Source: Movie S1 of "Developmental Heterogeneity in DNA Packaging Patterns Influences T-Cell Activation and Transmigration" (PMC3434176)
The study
The authors isolate cells from mouse bone marrow, thymus and spleen, representing different stages of T-cell development, and compare how DNA is arranged in the nucleus and the nucleus's physical properties.

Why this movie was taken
It is one of three live-cell movies, one each for bone marrow cells, thymocytes and naïve T-cells, used to follow the nuclear boundary. This one shows the nucleus of a bone marrow cell from a transgenic mouse expressing H2B-EGFP, a fluorescent histone that marks chromatin. The images were thresholded and made binary, so the black shape is the nucleus and white is everything else; no internal detail or cytoplasm is shown. Single panel. The printed clock runs from 0 to 477.60 s over 81 frames, about 6 s apart. Scale bar 5 µm. Imaging was on a confocal microscope; whether each frame is one plane or a projection is not stated, nor is the exact bone marrow cell type for this movie.

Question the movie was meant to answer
Does the outline of the nucleus change over time in a bone marrow cell, and if so, how and by how much?

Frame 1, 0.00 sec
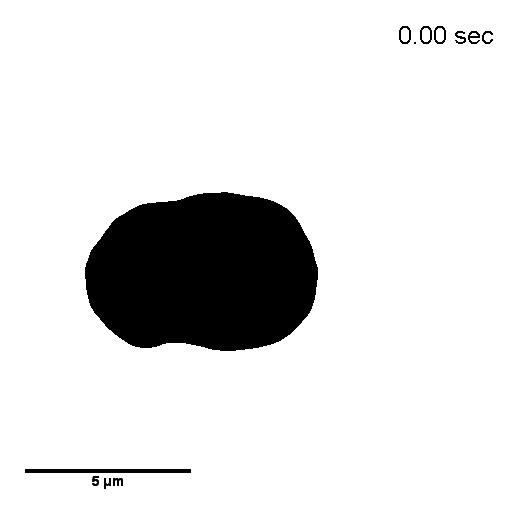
The nucleus of a living bone marrow cell is a deformable body. Chromatin fills it, the lamina lines the envelope, and LINC-complex proteins connect the envelope to actin and microtubules outside. In stretched single nuclei, chromatin sets the resistance to small extensions, while lamin A stiffens the nucleus beyond about 30% extension (PMC5973264). Its shape at any moment reflects the balance between this internal stiffness and cytoskeletal forces. For blood cells the expectation is not simple: naïve T-cells have highly condensed chromatin, yet reported T-cell nuclei are soft, while human CD34+ progenitor nuclei combine a low lamin A:B ratio with a stiff nucleus (PMC12785203). How far an outline moves therefore cannot be read directly as softness. The experiment asks how far the boundary moves over about eight minutes. H2B-EGFP marks chromatin, so the thresholded outline follows the chromatin edge and only stands in for the envelope.

At the start, this nucleus is elongated rather than round, about 7 µm long and 4.8 µm wide. Shallow indentations face each other across its long sides, nearer one end, giving it a faint two-lobed form with a smaller and a larger part. The envelope therefore is not uniformly taut here. Cytoskeletal bundles or a centrosome pressing inward could cause this, as could a lobulated or kidney-shaped nucleus typical of some marrow lineages; the cell type is unknown. One frame cannot tell whether the indentations are fixed or transient.

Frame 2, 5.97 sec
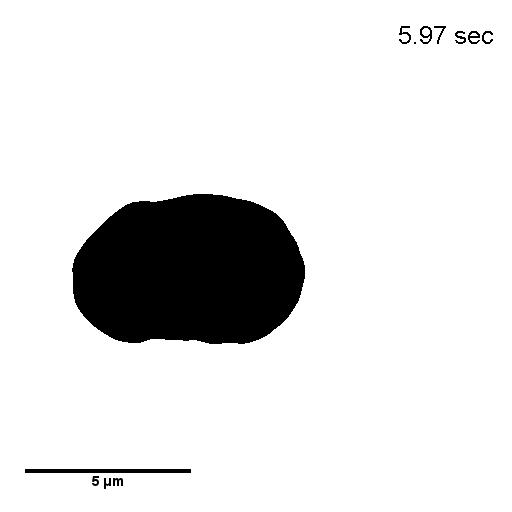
The whole nucleus has moved about 0.4 µm toward its smaller lobe in six seconds, while parts of its boundary have been reshaped. Cytoskeletal pulling or crawling of the cell could carry it at this speed, but so could a loosely attached cell or stage drifting, and without cytoplasm in view these cannot be separated. The two indentations travelled with the nucleus, so they probably belong to the nucleus or to structures moving with it, rather than to something fixed outside.

Allowing for that shift, the long axis stays near 7 µm, but the nucleus narrows from about 4.8 to 4.5 µm. The larger lobe's bulge beside the lower indentation has flattened, broadening that notch, and one shoulder of the smaller lobe has straightened. Such local bending of a few tenths of a micrometre fits a compliant envelope under uneven forces. Narrowing without lengthening need not mean volume loss: a slight roll or focus change would also shrink the outline.

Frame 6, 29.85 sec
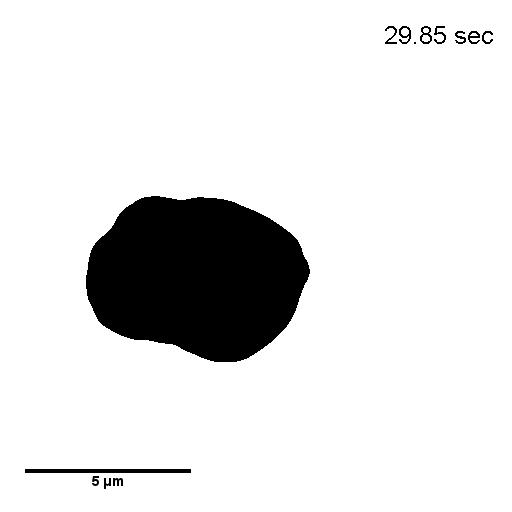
The nucleus is being remoulded unevenly. The lower flank of its larger lobe pushed out by about 0.3 µm within six seconds, then crept further, so the nucleus is now about 5.0 µm wide and 6.7 µm long. The adjoining end wall flattened, then curved inward, leaving a narrow point; that wall has since partly refilled, but the point remains. A new notch has appeared in the smaller lobe's shoulder.

Because the outline area is nearly unchanged, the chromatin and soft envelope are probably being displaced from one region to another rather than swelling. Cytoskeletal elements pressing beside the point, or pulling on it through LINC complexes, could do this; rolling of a lobulated nucleus could also contribute. In-plane rotation alone could not make these new concavities.

Both original indentations are still present. The upper dip stays about 2.6-2.8 µm from the smaller lobe's end, and the lower one also keeps its place to within about 0.2 µm, so over half a minute they behave as features carried by the nucleus. The early displacement did not continue: the nucleus has shifted slightly back.

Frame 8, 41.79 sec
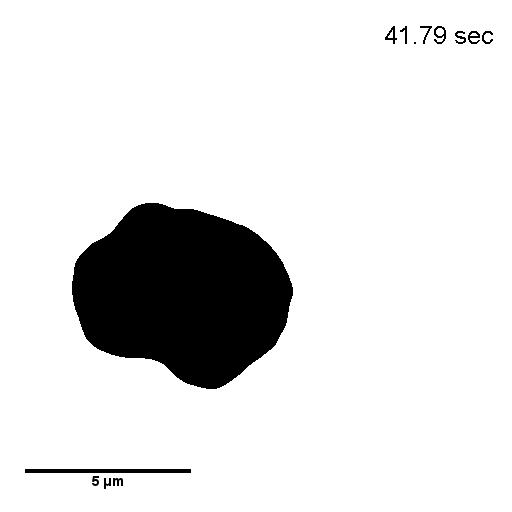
The nucleus keeps bulging outward at one flank while the boundary beside it draws in. The larger lobe's lower flank pushes out further, and the upper shoulder roughly opposite it, on the smaller lobe's side, also rises by about 0.3 µm once the overall shift is allowed for. Together they take the nuclear width from about 5.0 to 5.4 and then 5.6 µm, while its length stays near 6.7 µm. The lower notch deepens from about 0.2 to 0.3 µm and the wall on the bulge's other side straightens, leaving a distinct knob. The smaller lobe's shoulder notch also deepens slightly, while the upper dip keeps its depth.

Outline area rises by about 5%, so redistribution within the nucleus, perhaps with some chromatin entering the imaged section, fits better than swelling. A contractile actin band or microtubule bundle could be indenting the envelope around the knob, with chromatin displaced into it; roll of the nucleus could also bring a lobe into view. Persistence over several frames argues against brief thermal flicker.

The end-wall point has blunted, so that deformation was transient. The nucleus also moves, about 0.4 µm toward its smaller lobe and about 0.5 µm toward the knob's side, though the growing bulge accounts for part of the second figure. Crawling and drift remain possible.

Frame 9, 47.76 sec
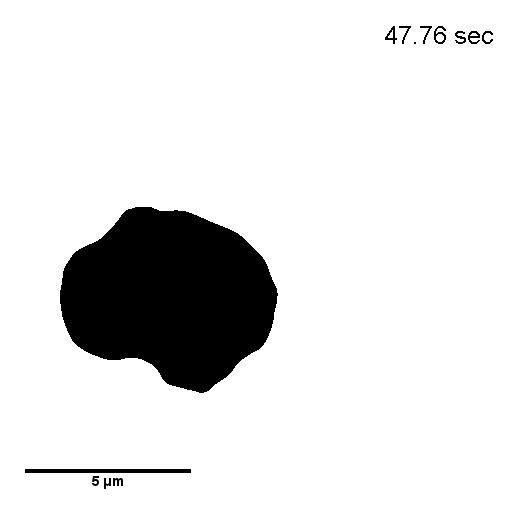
The nucleus has stopped widening, but the envelope on both sides of the knob is still drawing in. Once the overall shift is allowed for, the lower notch and the concave wall opposite each deepen by roughly 0.1-0.15 µm, narrowing the knob's base. Its end also flattens and becomes angular. Nuclear width holds at about 5.6 µm, and length slips only slightly, to about 6.6 µm.

Inward bending without further outward growth weakens my picture of chromatin being squeezed directly into the knob. The material could instead be moving out of the imaged plane, or a slight roll could be changing the section. Pinching from both sides still fits a contractile actin band or paired cytoskeletal elements, though neither is visible.

The nucleus travels about another 0.4 µm toward its smaller lobe, a second consecutive step in that direction. Sustained motion of about 4 µm/min is plausible for a crawling cell, but drift remains possible. The shoulder notch and upper dip largely travel with it, so these contours now persist through translation.

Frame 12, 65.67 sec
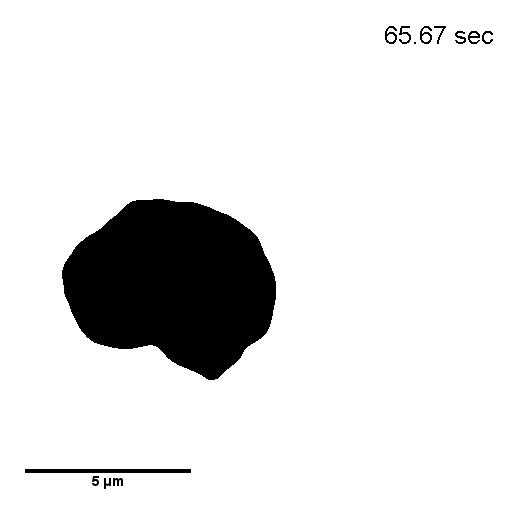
The envelope's inward bending has become one-sided, which weakens my picture of a band pinching the knob. Its base keeps roughly the same width, but the side facing the lower notch loses its outer corner, turning a blunt knob into a tapered point. The notch itself becomes a narrower kink about 0.4 µm nearer the knob, while the opposite wall stays concave. Tension pulling on the tip, or chromatin and envelope sliding along or out of the plane, could produce this; a slight roll also could.

The smaller lobe's shoulder notch largely flattens within the first six seconds and stays shallow, so that dent was transient, probably because a local load eased or the envelope recoiled. The larger lobe's upper flank becomes more angular. Width slips to about 5.5 µm and length to 6.5 µm, giving no sign of swelling.

Travel toward the smaller lobe has stopped; after a brief pause the nucleus moves about 0.2 µm per frame away from the knob's side. This change of direction argues against steady drift, but does not show crawling.

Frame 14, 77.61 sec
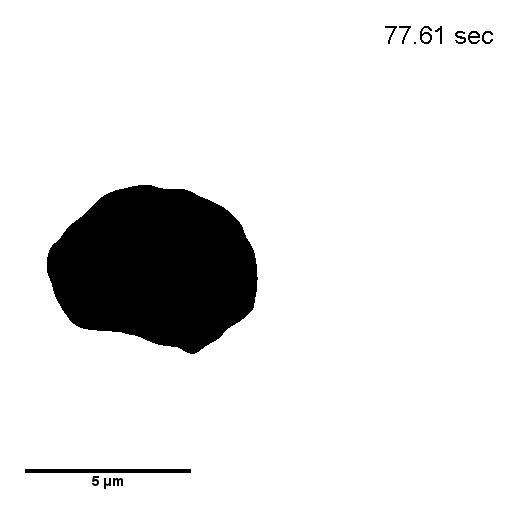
The nucleus is taking its protrusion back in and becoming smoother, which suggests that the load shaping the knob has eased. Once the overall shift is allowed for, the tapered tip retracts by roughly 0.3 µm, mostly in the last six seconds, leaving a small nub. The lower notch opens into a gentle slope, the concave wall opposite becomes shallower, and width drops from about 5.5 to 5.1 µm. The nucleus does not lengthen to compensate, and its outline area has fallen by about a tenth since 42 s.

Pulling on the tip can no longer be dominant. Recoil of the lamina and chromatin after a cytoskeletal attachment or compression relaxed is a likely cause of the smoothing. Recoil within this section would not by itself lose area, however, so slight roll, or chromatin leaving the imaged plane, probably also contributes.

Elsewhere, the smaller lobe's shoulder notch briefly sharpens, then softens, so local forces probably still fluctuate. The nucleus now moves diagonally, about 0.5 µm away from the knob's side and 0.5 µm toward its smaller lobe, faster in the second step; crawling, release of a tether and passive movement all remain possible.

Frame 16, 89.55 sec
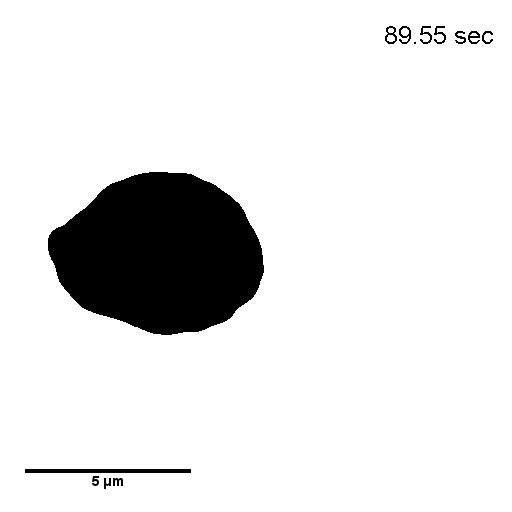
The nucleus finishes absorbing its protrusion, while deformation moves to other parts of the envelope. The last nub disappears within six seconds, leaving a flat facet that then rounds off, and width falls from about 5.1 to 4.9 µm. Length recovers from about 6.3 to 6.5 µm, but this comes from a short beak at the smaller lobe's end rather than from the nuclear body. The area lost with the knob does not return: the outline is now about 12% smaller than at 42 s. The knob's chromatin therefore was not simply pushed back along the long axis within this section; some has probably moved out of plane, or the nucleus has rolled slightly.

The beak persists and rounds, with shallow concavities on both sides. Tension through LINC-linked filaments or squeezing behind the tip could form it; roll could too. The wall beside the former knob first straightens, then dents again close to its earlier concavity. That recurrence hints at a local load or compliant spot that stays with the nucleus.

Movement away from the knob's former side continues, slowing to about 0.2 µm per frame. It outlasts the knob, so the two need not share a cause.

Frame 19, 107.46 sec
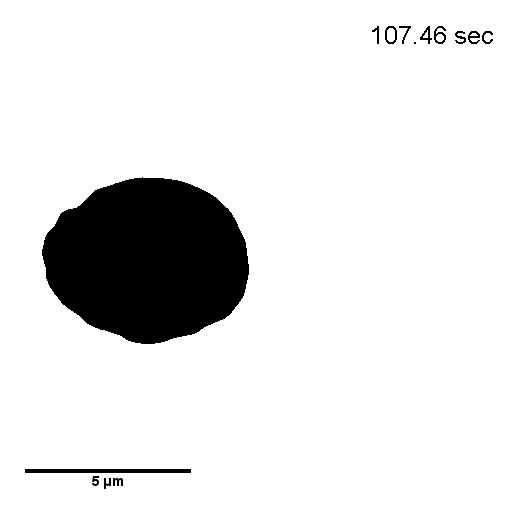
The nucleus is rounding up by broadening its pointed end, while smaller ripples come and go elsewhere. The smaller lobe's beak is still distinct six seconds in, then merges into a blunt end as both of its flanks fill outward. Length falls from about 6.5 to 6.2 µm and width rises only slightly, to about 5.0 µm. With outline area roughly steady, a likely explanation is that tension on the tip eased and the lamina recoiled, spreading chromatin sideways; roll could also hide the tip. The two-lobed form has largely faded, so it was probably not a fixed feature.

The wall beside the former knob flattens, dents again nearby, then smooths, favouring a fluctuating load over a lasting one. A small bulge on the lower flank and a new shoulder above the former beak show that local bending continues.

Movement away from the knob's former side stops, then reverses slightly, while the nucleus shifts toward its smaller lobe. Steady drift cannot explain this alone.

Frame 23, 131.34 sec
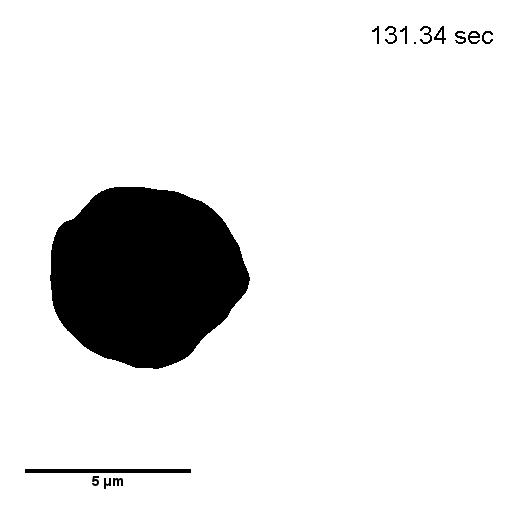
The nucleus keeps losing its elongation but does not settle into a smooth, relaxed shape: length slips from about 6.2 to 6.0 µm while width climbs from 5.0 to 5.5 µm. Most of the widening comes from the lower flank bulging outward, as it did when the knob formed. The wall between this bulge and the larger lobe's end first flattens, then turns shallowly concave and stays so, while that end sharpens into a point. Pressure on the wall, or LINC-transmitted pulling at the point and bulge, could reshape the compliant envelope this way; roll could also contribute, and area rises too little to show swelling.

Because a dent returned beside the former knob and lasted at least 12 s, I was too quick to favour a merely fluctuating load there; a compliant spot or recurrent load is plausible. The notch near the former beak deepens, then partly relaxes, while the smaller lobe's end broadens. The nucleus now shifts about 0.5 µm toward the knob's former side, though asymmetric bulging accounts for part of this.

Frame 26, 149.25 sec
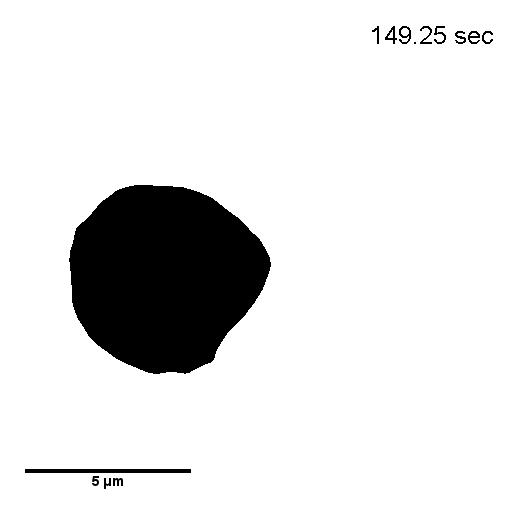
The nucleus begins a new protrusion at nearly the same place as its first knob, supporting a recurrent load or compliant spot there. The dent between the larger lobe's point and the lower flank shifts within six seconds, then almost straightens. In the last six seconds the flank's corner pushes out about 0.4 µm beyond the overall shift, and the wall beside it turns sharply concave. Pulling through LINC complexes on that corner, or indentation next to it, could displace soft chromatin this way; roll could also expose a lobe. Width reaches about 5.7 µm while length stays near 6.0-6.1 µm, too little change to show swelling.

Elsewhere the envelope relaxes: the notch near the former beak fades to an angular corner, and the larger lobe's point, still sharp at 143 s, broadens.

The nucleus also travels about 0.6 µm toward its larger lobe's end, speeding up with each frame. This motion reverses its earlier direction, as crawling or cytoskeletal pulling might, though passive movement remains possible.

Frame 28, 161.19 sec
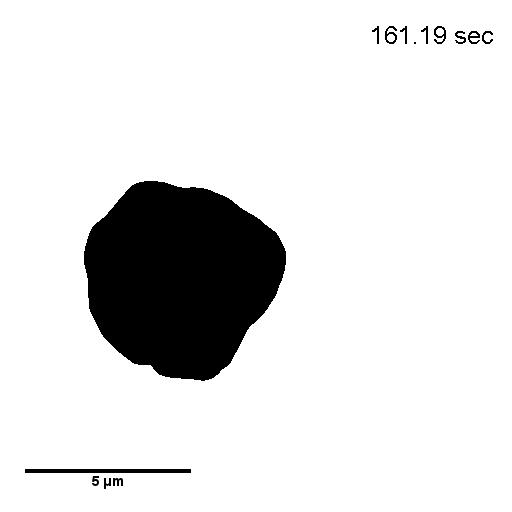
The nucleus builds a broader protrusion on its lower flank while its envelope starts to undulate around much of the perimeter. The sharp corner seen earlier rounds off within six seconds, so sustained pulling at that corner is unlikely. The wall beside it, toward the larger lobe's end, stays concave throughout, about 0.12-0.15 µm deep. A blunt lobe emerges, with a small step-like notch facing the smaller lobe and the persistent kink opposite. This resembles the first knob's two-sided indentation and again supports a recurrent load or compliant site there.

Width rises from about 5.7 to 5.9 and then 6.0 µm, while length stays near 6.1 µm. Meanwhile the upper flank gains a dip beside a raised shoulder, and both the former beak's notch and the smaller lobe's end become shallowly concave. Several cytoskeletal loads acting on a slack envelope could cause this multi-sided rippling; roll could contribute. Outline area has now risen by about 14% from its low at 84-90 s, nearly back to its starting value. Return of material to the imaged section, by roll or chromatin shifting, explains that more simply than swelling.

The nucleus moves another 0.4-0.5 µm toward its larger lobe's end, continuing its previous direction.

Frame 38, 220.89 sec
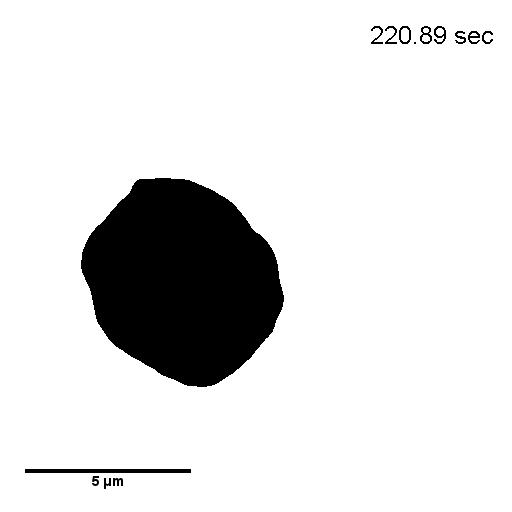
The nucleus absorbs its second protrusion by filling in around it, then the same flank begins to lengthen again. By 173 s both notches flanking the blunt lobe have gone and the lower flank forms a single corner. By 191 s that corner is rounding, and the wall between it and the larger lobe's end bulges outward, blunting that end. The corner's reach from the nuclear centre falls by about 0.2 µm by 203 s. Release of a local cytoskeletal load, followed by lamina recoil and chromatin spreading beneath it, could do this; roll could too. From about 209 s the corner sharpens and regains roughly half of that reach, so the flank is reloaded, or still compliant, soon after it relaxed.

The wall on its larger-lobe side stays convex for about 30 s, so any load on that wall is intermittent. Bending continues elsewhere: the long-lived dip on the upper flank flattens by 209 s, while a small dent appears nearer the larger lobe, and the smaller lobe's end is again concave at 221 s.

Width peaks near 6.5 µm and settles at 6.3, with length about 6.1; the long axis now runs obliquely, nearer to the original width. Outline area levels off near 28 µm², close to its value at the start, so the loss during the first knob's absorption was reversible. The nucleus wanders by about 0.3 µm without net travel, so its earlier directed motion has ended.

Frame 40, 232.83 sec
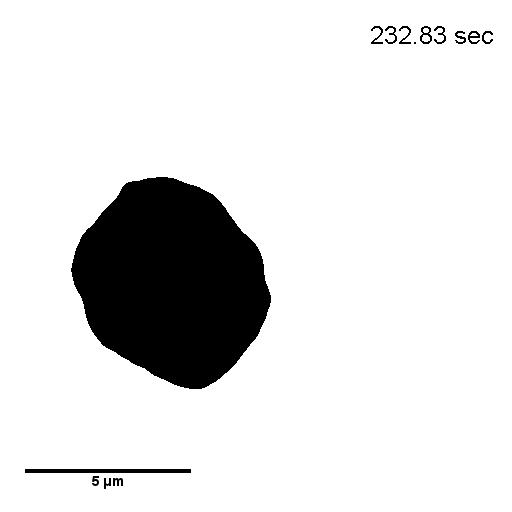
The nucleus keeps its overall size while its envelope goes on bending in several places at once. Width edges from about 6.3 to 6.4 µm and length from 6.1 to 6.0 µm, too little to show stretching or swelling.

On the upper flank, the small dent near the larger lobe spreads into a wider, shallow dip, and the smoothly curved wall beside it becomes an angular shoulder. The larger lobe's end keeps its blunt point, with a slightly deeper hollow above it. The lower flank's wall on the smaller-lobe side briefly dents at 227 s, then mostly straightens, while its corner stays narrow. Small cytoskeletal pushes and pulls on a soft lamina could cause this, with chromatin shifting locally beneath; slight roll is an alternative. Most deformations are now shallow, unlike the two earlier protrusions.

Net travel resumes, about 0.35 µm toward the smaller lobe's end and mostly in the first six seconds, so the wandering was only a pause. Crawling and passive movement remain indistinguishable.

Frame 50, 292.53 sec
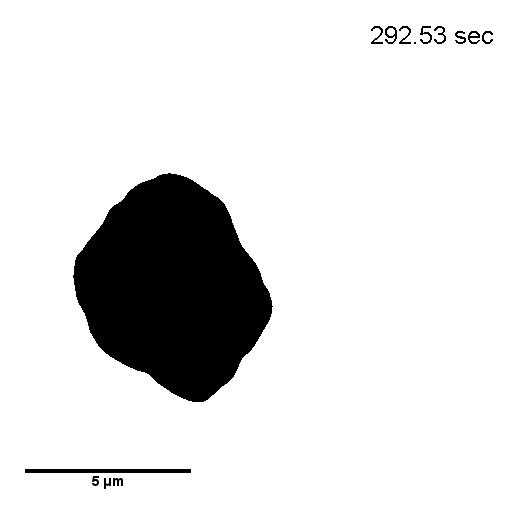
The nucleus keeps extending its lower flank into a third protrusion, again at the site of the first two. The corner gains about 0.2 µm of reach from the nuclear centre over the minute, gradually at first and with a further step at 275-281 s. A shallow hollow on its smaller-lobe side is there from early on and deepens slightly. A notch on its larger-lobe side appears only from about 263 s and sharpens to about 0.1 µm by 275 s. Because growth came before the two-sided narrowing, outward pulling through LINC complexes may have started it, with indentation shaping its base later. Roll remains possible.

The opposite, upper end lengthens too, by a similar amount. Width therefore rises from 6.4 to 6.9 µm while length stays near 6.0 µm, and the nucleus is now elongated across its original long axis. Outline area is almost unchanged, so this is reshaping and not swelling.

Elsewhere, the upper dip broadens and deepens from about 0.1 to 0.15 µm, persisting for tens of seconds as a sustained load would allow. The step beside the upper shoulder is sharpest at about 245 s, then relaxes, and the dent near the smaller lobe's end shallows. The resumed travel did not last: the nucleus stays nearly in place, and its frame-to-frame bending is about half what it was in the first three minutes.

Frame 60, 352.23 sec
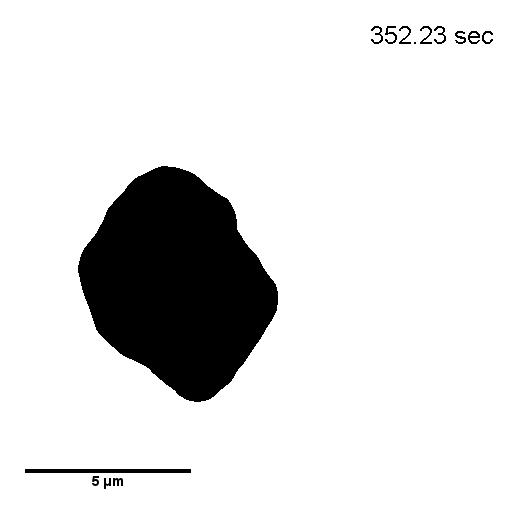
The nucleus keeps its third protrusion, and the indentations at its base relax on one side only. The larger-lobe notch stays near 0.1 µm until about 340 s, and by 352 s that wall is nearly straight. The smaller-lobe hollow persists throughout at about 0.15-0.2 µm, slightly deeper at 334 s. The tip barely advances and becomes blunter. Two-sided pinching is therefore not needed to hold the protrusion out; sustained pulling, slow lamina recoil, one-sided indentation, or chromatin filling beneath the envelope could do so, and roll could contribute.

Bending grows mainly on the upper flank. The broad dip deepens steadily from about 0.15 to 0.23 µm and gains a sharper shoulder from about 310 s; by 352 s that shoulder bulges outward over a narrow kink. A filament bundle or centrosome pressing inward there is possible, but unseen. The step on the shoulder's other side is still visible to about 316 s, then smooths away, suggesting a briefer load.

Width creeps from 6.9 to 7.1 µm, mainly at the upper flank, with length near 6.0 µm and area almost constant. The nucleus hardly travels, and apart from these slow trends its outline is now fairly stable from frame to frame.

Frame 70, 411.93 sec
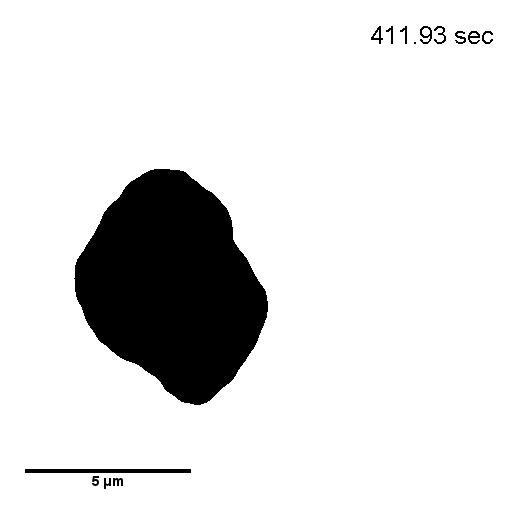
The nucleus keeps its third protrusion, which has now been standing for about three minutes, while its larger lobe's end draws in slightly. That end retreats by about 0.3 µm, mostly between 370 and 400 s, so length falls from about 6.0 to 5.8 µm while width holds near 7.1 µm. Local tension may have eased there, or slight roll may have shortened the section; area falls by only a few percent, so volume loss is not established.

The upper-flank kink looks blunter at 364 s and sharper again by 382 s, but its depth hardly changes until about 390 s, then increases from about 0.2 to 0.25-0.3 µm. It ends about 0.3 µm nearer the larger lobe's end. A lasting load on one fold, or a fold that the envelope is slow to recover from, could do this, but the load is unseen.

The smaller-lobe-side hollow beside the protrusion persists, and by 412 s it has shifted toward the tip, which narrows, while the adjoining corner rounds outward. The lasting protrusion looks unlike the first, quickly reversed knob, as slow chromatin rearrangement or sustained pulling might allow.

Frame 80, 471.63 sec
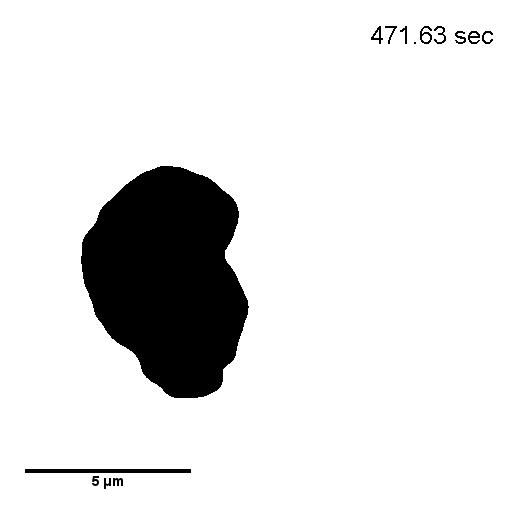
The nucleus folds more deeply on its upper flank and draws in its larger lobe's end, ending kidney-shaped. Change is slow until about 454 s, then fast: length falls from about 5.8 to 5.7 µm, then to 5.1 µm by 472 s, while width rises briefly to 7.3 µm and returns to 7.0. Both ends of the original long axis move in, the larger lobe's by about 0.4 µm and the smaller lobe's by about 0.25 µm. The kink roughly doubles in depth, from about 0.3 to nearly 0.6 µm within 20 s, and the shoulder beside it bulges over it. A centrosome or filament bundle pressing into this lasting fold is possible, but unseen.

The third protrusion is blunt by 460 s, as the hollow on its smaller-lobe side opens. Within the next 12 s that hollow deepens again, a new notch cuts into the larger-lobe side and its end flattens. Bilateral indentation has therefore returned, as with the first knob.

Outline area falls by roughly 8% in the last 12 s, as it did while the first knob was absorbed. Redistribution within this section cannot explain that; chromatin shifting out of plane or nuclear roll is likelier than such rapid volume loss, and inward movement from both sides fits a changing section. Part of the deeper fold could share that cause.

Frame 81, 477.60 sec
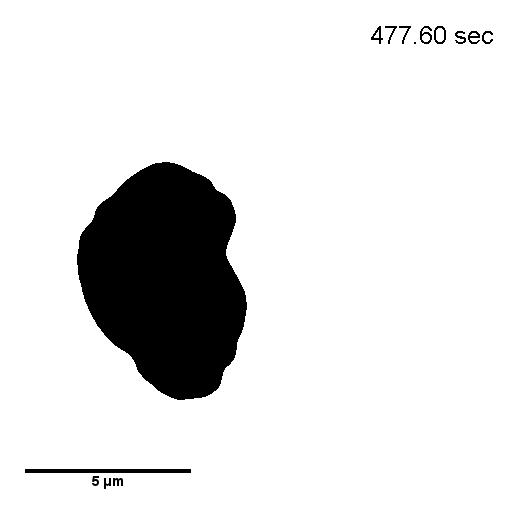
The nucleus recovers a little of its outline while its lasting fold eases, but its envelope is still rippling when the movie ends. Width rises from about 7.0 to 7.2 µm and length from 5.0 to 5.1 µm, partly reversing the recent area loss, which favours a change of section or chromatin moving out of plane over true volume loss. The upper-flank fold shallows slightly, by about 0.1 µm, and its floor rounds. The shoulder beside it gains a new small notch, so bending is spreading locally. The third protrusion rounds its flat end as both base notches soften, consistent with a varying load or lamina recoil, though slight roll could contribute.

Over eight minutes, this nucleus has gone from about 7 by 4.8 µm to an outline elongated roughly at right angles to its original axis. Two lower-flank protrusions were absorbed and a third lasted, as expected of a soft nucleus under changing cytoskeletal forces, though those forces and any rotation remain unseen.

